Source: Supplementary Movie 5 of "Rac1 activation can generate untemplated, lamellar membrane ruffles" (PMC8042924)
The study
The authors combine lattice light-sheet microscopy, which images whole live cells quickly in 3D, with a light-switchable form of the small GTPase Rac1 (PA-Rac1), to study how actin-driven membrane protrusions on the upper (dorsal) cell surface behave when Rac1 is switched on and off.

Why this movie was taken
It belongs to experiments in which the same cell is photoactivated several times, with the activating light off in between. The cells are human retinal pigmented epithelial (RPE1) cells transiently expressing mCherry-tagged PA-Rac1, the only marker; the dark red to yellow-white scale shows its fluorescence intensity. Activation uses a 445 nm laser in wide-field mode, independent of the imaging. A "LASER ON" label appears in the first frame. Single panel; the view and scale change during the movie (scale bar 10 µm at the start, 5 µm at the end). The printed clock reads 0:00 in the first frame and 1:18 in the last; its units and the frame interval are not stated, and it is unclear whether it runs continuously across views.

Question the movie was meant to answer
How does the cell surface change over time when PA-Rac1 is switched on and off repeatedly?

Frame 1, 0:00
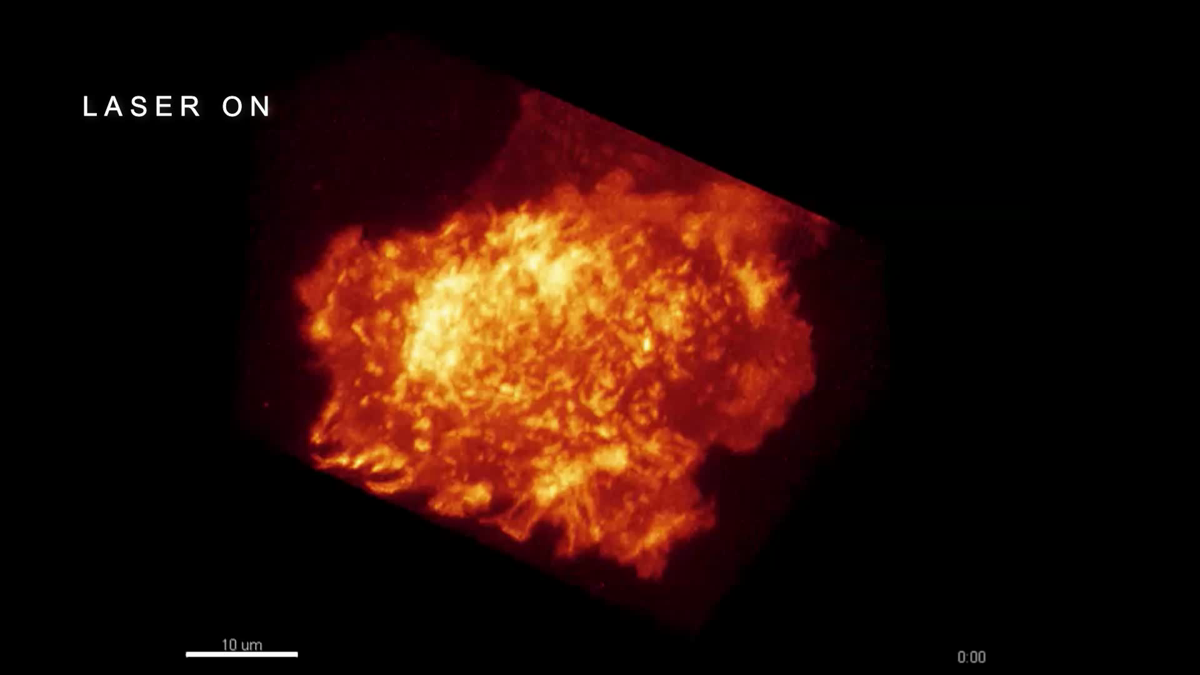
An RPE1 cell, a flat adherent epithelial cell, is displaying its dorsal membrane, which endogenous Rac1 normally shapes by recruiting the WAVE complex, so that Arp2/3 builds branched actin and pushes out lamellipodia and ruffles. In PA-Rac1, a plant LOV domain blocks Rac1's effector-binding surface. Blue light unfolds the linking helix and exposes Rac1, and in darkness the LOV domain refolds, known from other work to take tens of seconds to about a minute. Repeated pulses therefore ask whether one cell can raise and dismantle protrusions again and again. mCherry shows where PA-Rac1 is, together with how much membrane and cytoplasm is stacked there, but not whether it is active.

With the activating laser on, the cell already has a rough surface: short, curved, PA-Rac1-rich folds crowd its dorsal side, probably small ruffles. Its margin is lobed, with a thin, smoother, dimmer sheet resembling a lamella on one flank and ribbed, folded edges elsewhere. The brightest region is probably the thick cell body plus overlapping folds. A fainter area beyond the upper margin may be a neighbour expressing less. Without a dark frame beforehand, these folds cannot yet be credited to the light; endogenous Rac1 or residual PA-Rac1 activity could also produce them.

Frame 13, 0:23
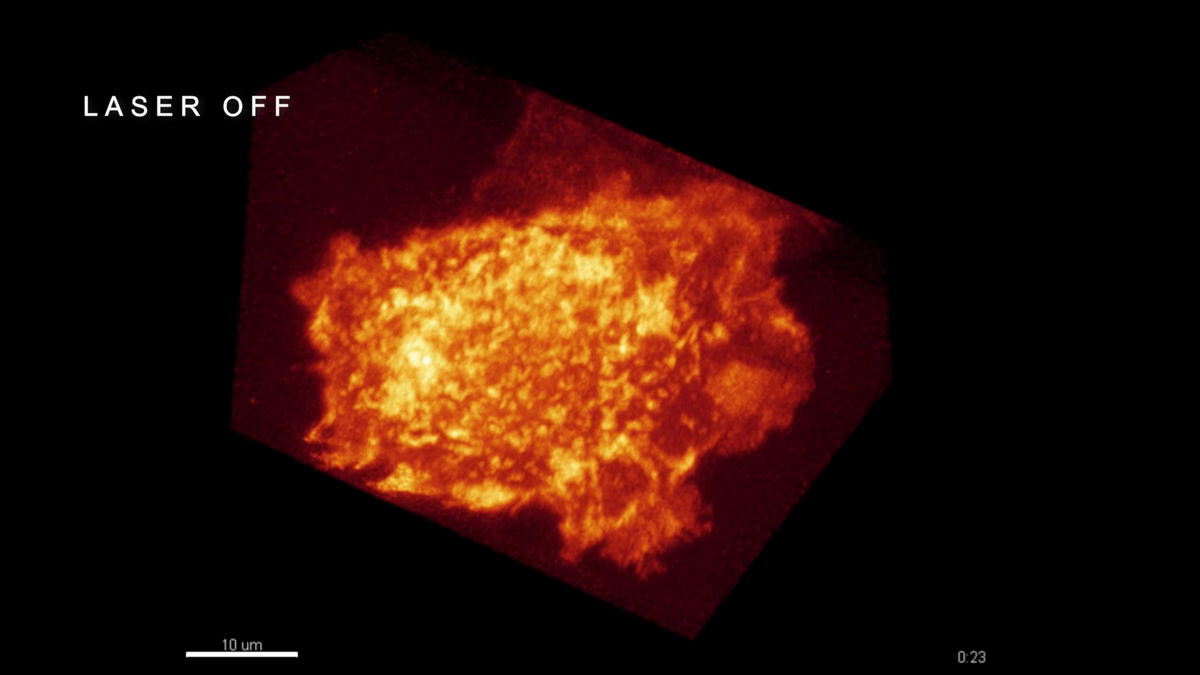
Once the activating light goes off, between 0:08 and 0:10, the cell reorganises its dorsal surface rather than going smooth. The longer curved folds give way to shorter, more evenly scattered bumps and ridges, and the dense patch of stacked membrane over the cell body breaks up gradually. At the lower margin, the ribbed ruffle cluster also thins, leaving a flatter lobe crossed by a few folds. This fits PA-Rac1 refolding in the dark: WAVE–Arp2/3 would add fewer branches while existing filaments disassemble, so tall ruffles probably lose support. The short structures that remain may be maintained by endogenous Rac1 or be microvillus-like.

The footprint barely changes, so the adherent edge is not retracting. In the thin flank, a smooth dense patch, already emerging under light, persists and sharpens, perhaps a thickened or overlapping lamella. At 0:23 the background rises across the whole volume, possibly the first stray activating light, so brightness there does not show PA-Rac1 gain. One switch-off cannot exclude spontaneous ruffle turnover.

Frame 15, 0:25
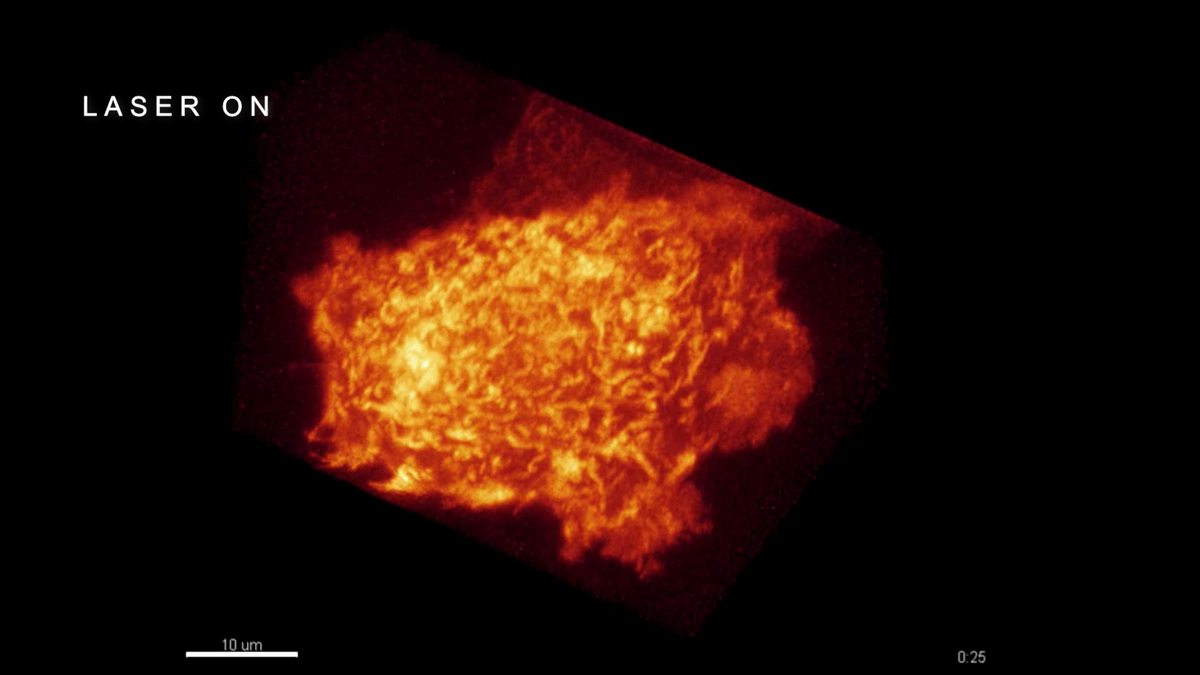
The cell raises elongated dorsal ruffles again as soon as the activating light returns. At 0:23, with the laser just switched on, the surface is still the short, bumpy one left by the dark phase; by 0:25, long, curved, PA-Rac1-rich folds cover much of it, most clearly between the cell body and the thin flank. The lower lobe also loses its open gaps and fills with finer folds. LOV unfolding is known to be nearly immediate, so the delay is probably set by WAVE–Arp2/3 building enough branched actin to lift membrane.

This return strengthens the link between light and ruffling, although spontaneous turnover is still not excluded. The footprint holds, so the response is mainly dorsal reshaping rather than spreading. The fainter probable neighbour also shows fine curved folds, as whole-field activation would allow. Lower background sharpens the folds, but cannot alone explain their new shapes and positions.

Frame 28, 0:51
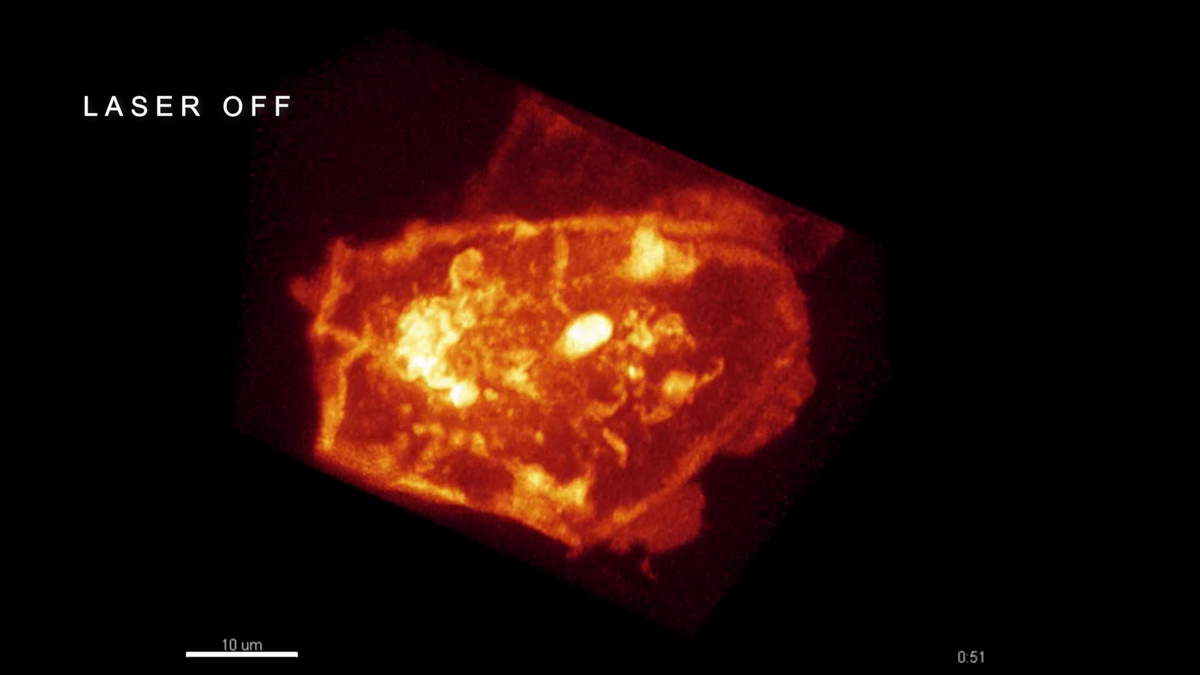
The cell first builds its folds into fewer, larger ruffles, then dismantles most of them after the light goes off. Under light, the crowded short folds give way by 0:29 to long, winding, PA-Rac1-rich ridges with smoother membrane between them, so coarsening begins before switch-off; continued branched-actin growth and merging of neighbouring ruffles could explain it. The smooth dense patch on the thin flank disperses in the same interval. Light goes off between 0:33 and 0:35, and the ridges then shorten and gather into clumps while the dorsal membrane clears, fastest over the thin flank.

One loose clump tightens from 0:47 and by 0:51 has rounded into a smooth, solid-looking oval about 4 µm long. Its origin in gathered folds favours collapsed, stacked membrane over a bleb; without a visible dark lumen, it cannot be called a macropinosome. A dense band forms along the left and lower margins while the light is on, and by 0:45–0:47 in darkness it continues as a ridge set inside the edge of the thin flank, perhaps a residual peripheral ruffle or an actin arc. The footprint otherwise holds, though the spiky fringe of the lower lobe rounds off and leaves a small fragment behind. Unlike the first dark phase, which left scattered bumps, this one leaves large clumps, so the cycles are not identical.

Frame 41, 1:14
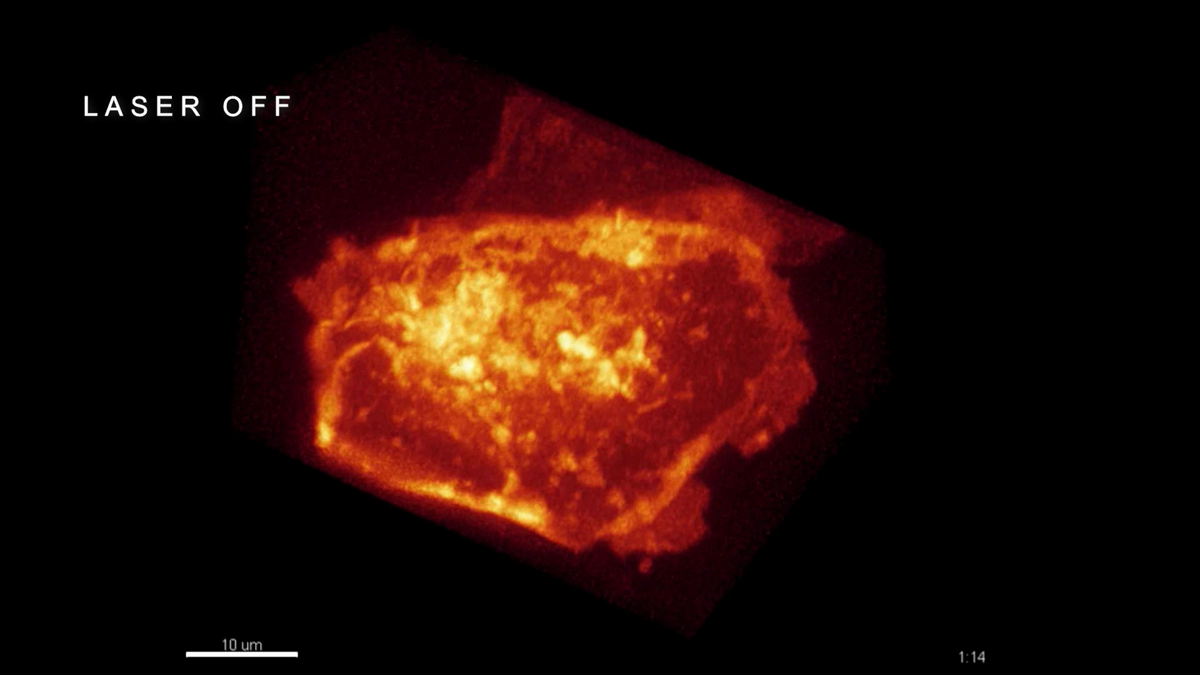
The cell keeps dismantling its dorsal ruffles through this longer dark phase, now breaking down the clumps that switch-off left behind. Breakdown is uneven: at 0:55–0:58 the large clump over the cell body is still compact, while the oval rounds up and its dense core already begins to shrink, losing more than half its area between 0:53 and 1:02. Between about 1:04 and 1:10 the clump loosens into a diffuse patch and the oval is reduced to a few small bright pieces. The clump near the lower margin also flattens toward the edge. With PA-Rac1 probably refolded, actin disassembly and membrane relaxation would outpace new Arp2/3 branching. The oval's shrinkage favours collapsing folded membrane or a retracting bleb, although internalised fragments remain possible.

The thin flank is left with only scattered bumps, while the marginal ridge and footprint largely persist, so peripheral structure seems less dependent on PA-Rac1 activity. The large clumps were therefore a transitional stage, making this dark phase more like the first than I suggested. Late noise may exaggerate the fine texture.

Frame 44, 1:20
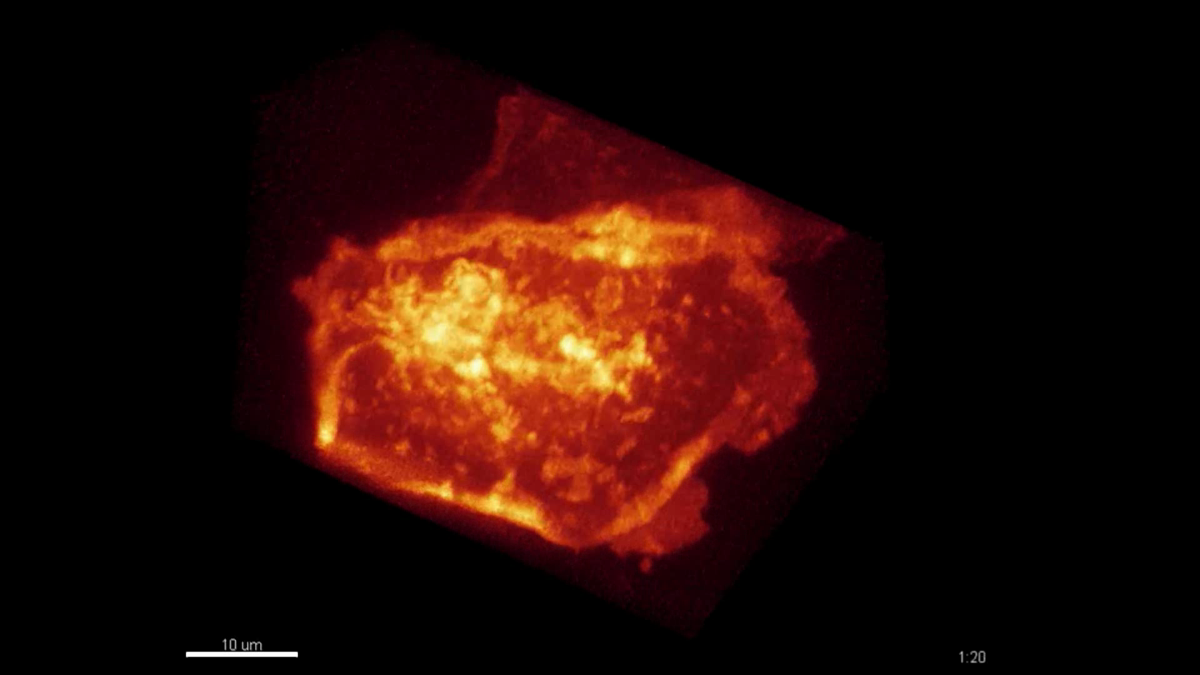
The cell has largely finished dismantling its large ruffles and settles into a low-relief state, with slow local remodelling of what is left. Through 1:18, still in the dark, the paired dense remnants near the centre stay in place and no long dorsal ridges return, so the remaining structure probably depends little on PA-Rac1, relying instead on endogenous Rac1 or slowly disassembling actin.

The surface is not frozen. By 1:20 the diffuse patch over the cell body resolves into short curled folds, one nearly ring-shaped, and small flat, rounded flaps stand out toward the lower margin and thin flank. These may be weak new ruffles; a curled fold or cup could look like the ring, but nothing shows closure or uptake. Falling noise exaggerates their sharpness. The upper arching fold on the side flank fades while its lower neighbour and the footprint hold.

The "off" label has gone at 1:20 with no "on" label, so the new folds cannot yet be credited to light.

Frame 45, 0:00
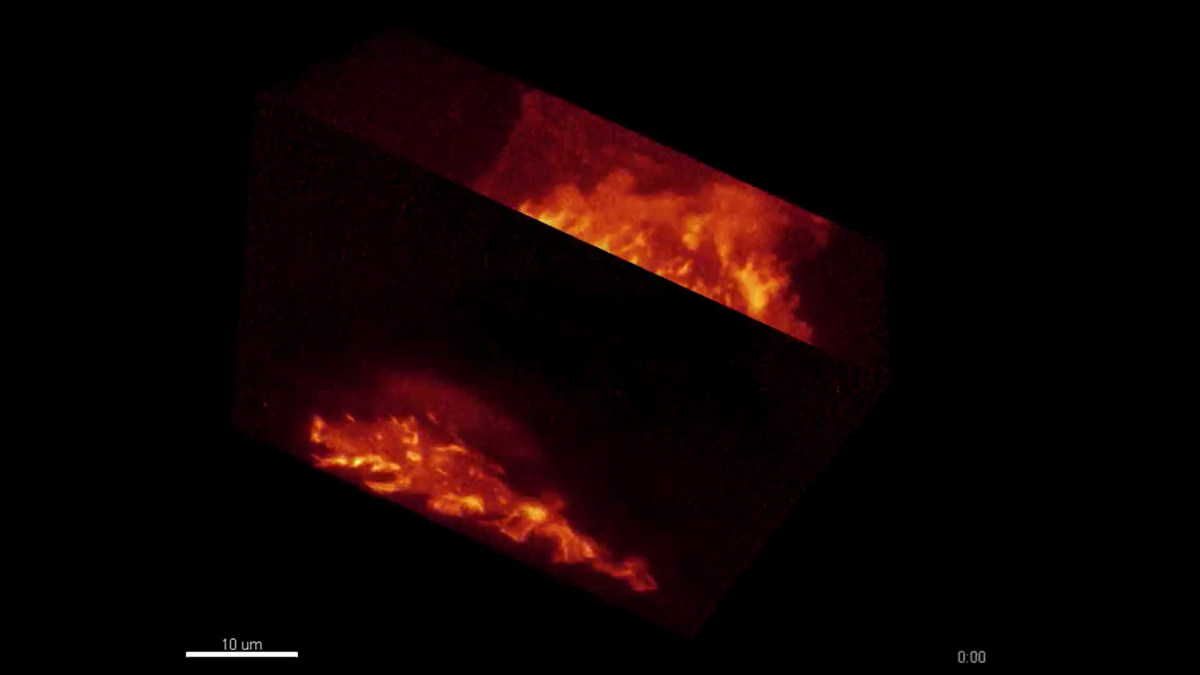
The cell has not collapsed or moved. The clock returns to 0:00 and the volume now appears cut open, so this is probably the first time point again, shown through a slicing plane, and the loss of most of the cell is not a biological response. It also means the clock restarts between views, so nothing here follows from the 1:20 state.

The part left in front of the cut does isolate the marginal folds. Near the lower margin, the cell's PA-Rac1 lies in thin, sharp, curved strips and small loops with dim gaps between them. These match the ribs and folds seen there at the start of the first view, so they are most simply the intact ruffled margin rather than membrane sheets cut across. Each strip probably brings two closely apposed membranes together and so concentrates membrane-associated PA-Rac1. A loop could be a folded or cup-shaped ruffle, but this view cannot show closure. The faint smooth dome beside them may be cell body or out-of-plane signal; it cannot be identified. No laser label is visible here, so this frame alone says nothing about activation.

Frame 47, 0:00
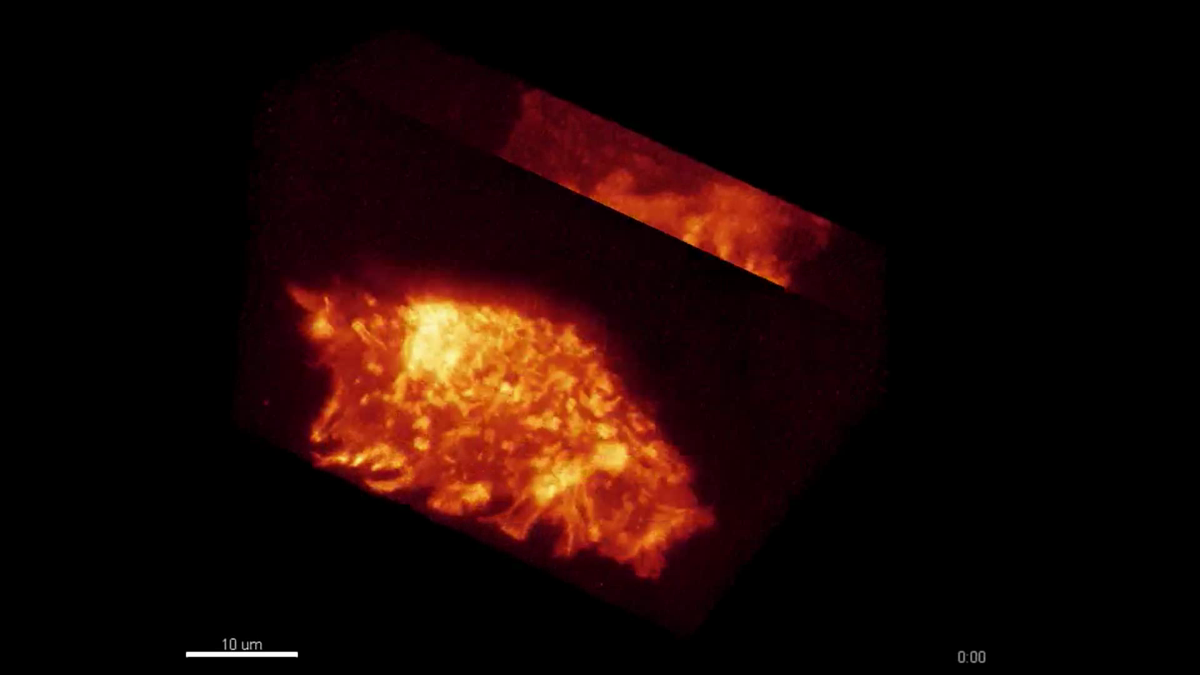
The cell does not change here. The clock stays at 0:00 while the cut moves through one fixed volume, so the apparent growth is not spreading or ruffling. The marginal folds keep the same shapes and positions as more of the cell behind them is restored, which confirms that they are surface folds.

The view does show how the cell is organised. Short PA-Rac1-rich bumps and curled folds crowd the dorsal membrane inward from the lower margin, and a dense patch emerges where the cell body is probably thick or folds overlap. At the lower margin, ribs fan out from a dense base with dim gaps between them, suggesting a pleated edge, perhaps ruffles stiffened by actin bundles, though actin is unlabelled.

The faint dome recedes with the cut, so it is more likely signal from beyond the section than a separate structure.

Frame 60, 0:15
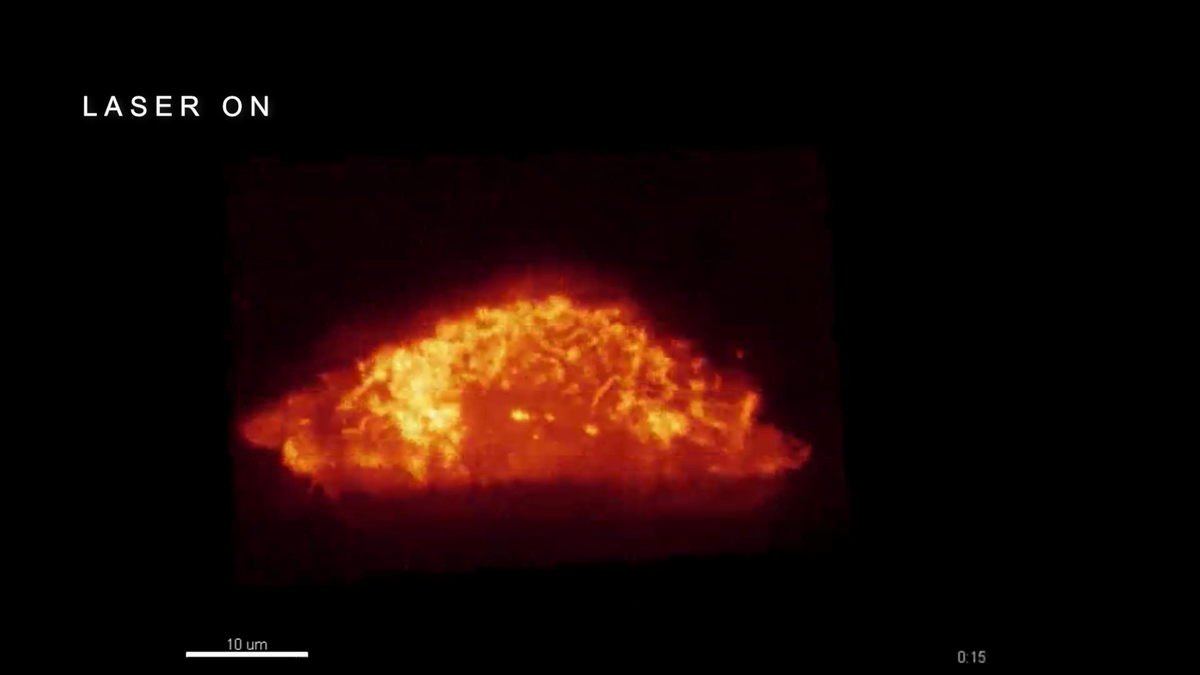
The cell loosens and redistributes its surface folds through the switch-off without changing its spread. Turned to a cut, side-on view by 0:02, it shows a smooth, dim, dome-shaped region, probably thick cell interior and perhaps including the nucleus, capped by PA-Rac1-rich folds. The dense patch sits on this dome's flank, so it is more likely crowded folds than the cell body itself, as I first suggested. A few bright spots within the dome hold their places, perhaps vesicles or aggregates rather than active protrusions.

The patch is compact until 0:05 but spreads into a looser mass by 0:09, around switch-off, while the fan of ribs on the opposite flank shortens and thickens. Remaining branched actin could let folds rearrange as Rac1 drive falls. Against the scale bar, cell width stays about 45 µm.

This view labels the light off from 0:06 and on again from 0:13, but the first view, of the same cell on the same clock, labels it off from 0:10 until 0:23. The dorsal surface stays short and bumpy at 0:15, so the cell is probably still in its first dark phase, and the one longer curved ridge there is better read as spontaneous ruffling than as a response to light.

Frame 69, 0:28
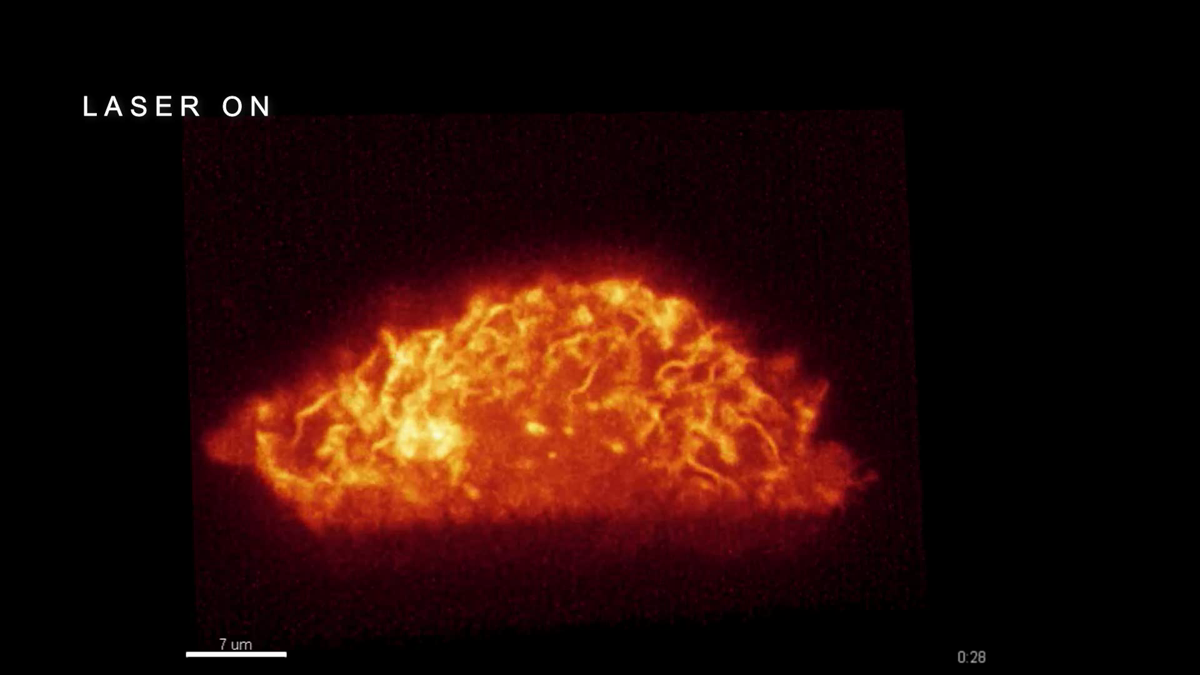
The cell raises long dorsal ruffles in an abrupt burst just after 0:23. Until then it keeps mostly short bumps and folds, with a few longer strands joining on the side flank, and at 0:25 the change is still slight. By 0:26–0:28 winding, PA-Rac1-rich ridges several micrometres long span the dorsal surface, separated by smoother membrane, and some folds stand out from the cell's profile. Renewed Arp2/3 branching probably extends and joins small folds, drawing on membrane already held in them. Cell width stays about 45 µm, so this is not spreading.

The spots inside the dome hold their places throughout, supporting internal vesicles or aggregates rather than ruffles.

The label here has read on since 0:13, but the burst fits the first view, which places switch-on at 0:23. Background also rises across the whole volume at 0:23 and at no other time in either view, possibly stray light as the activating laser starts. The cell therefore more probably answers activation within a few clock units than after a long lag, and this view's label is likely early.

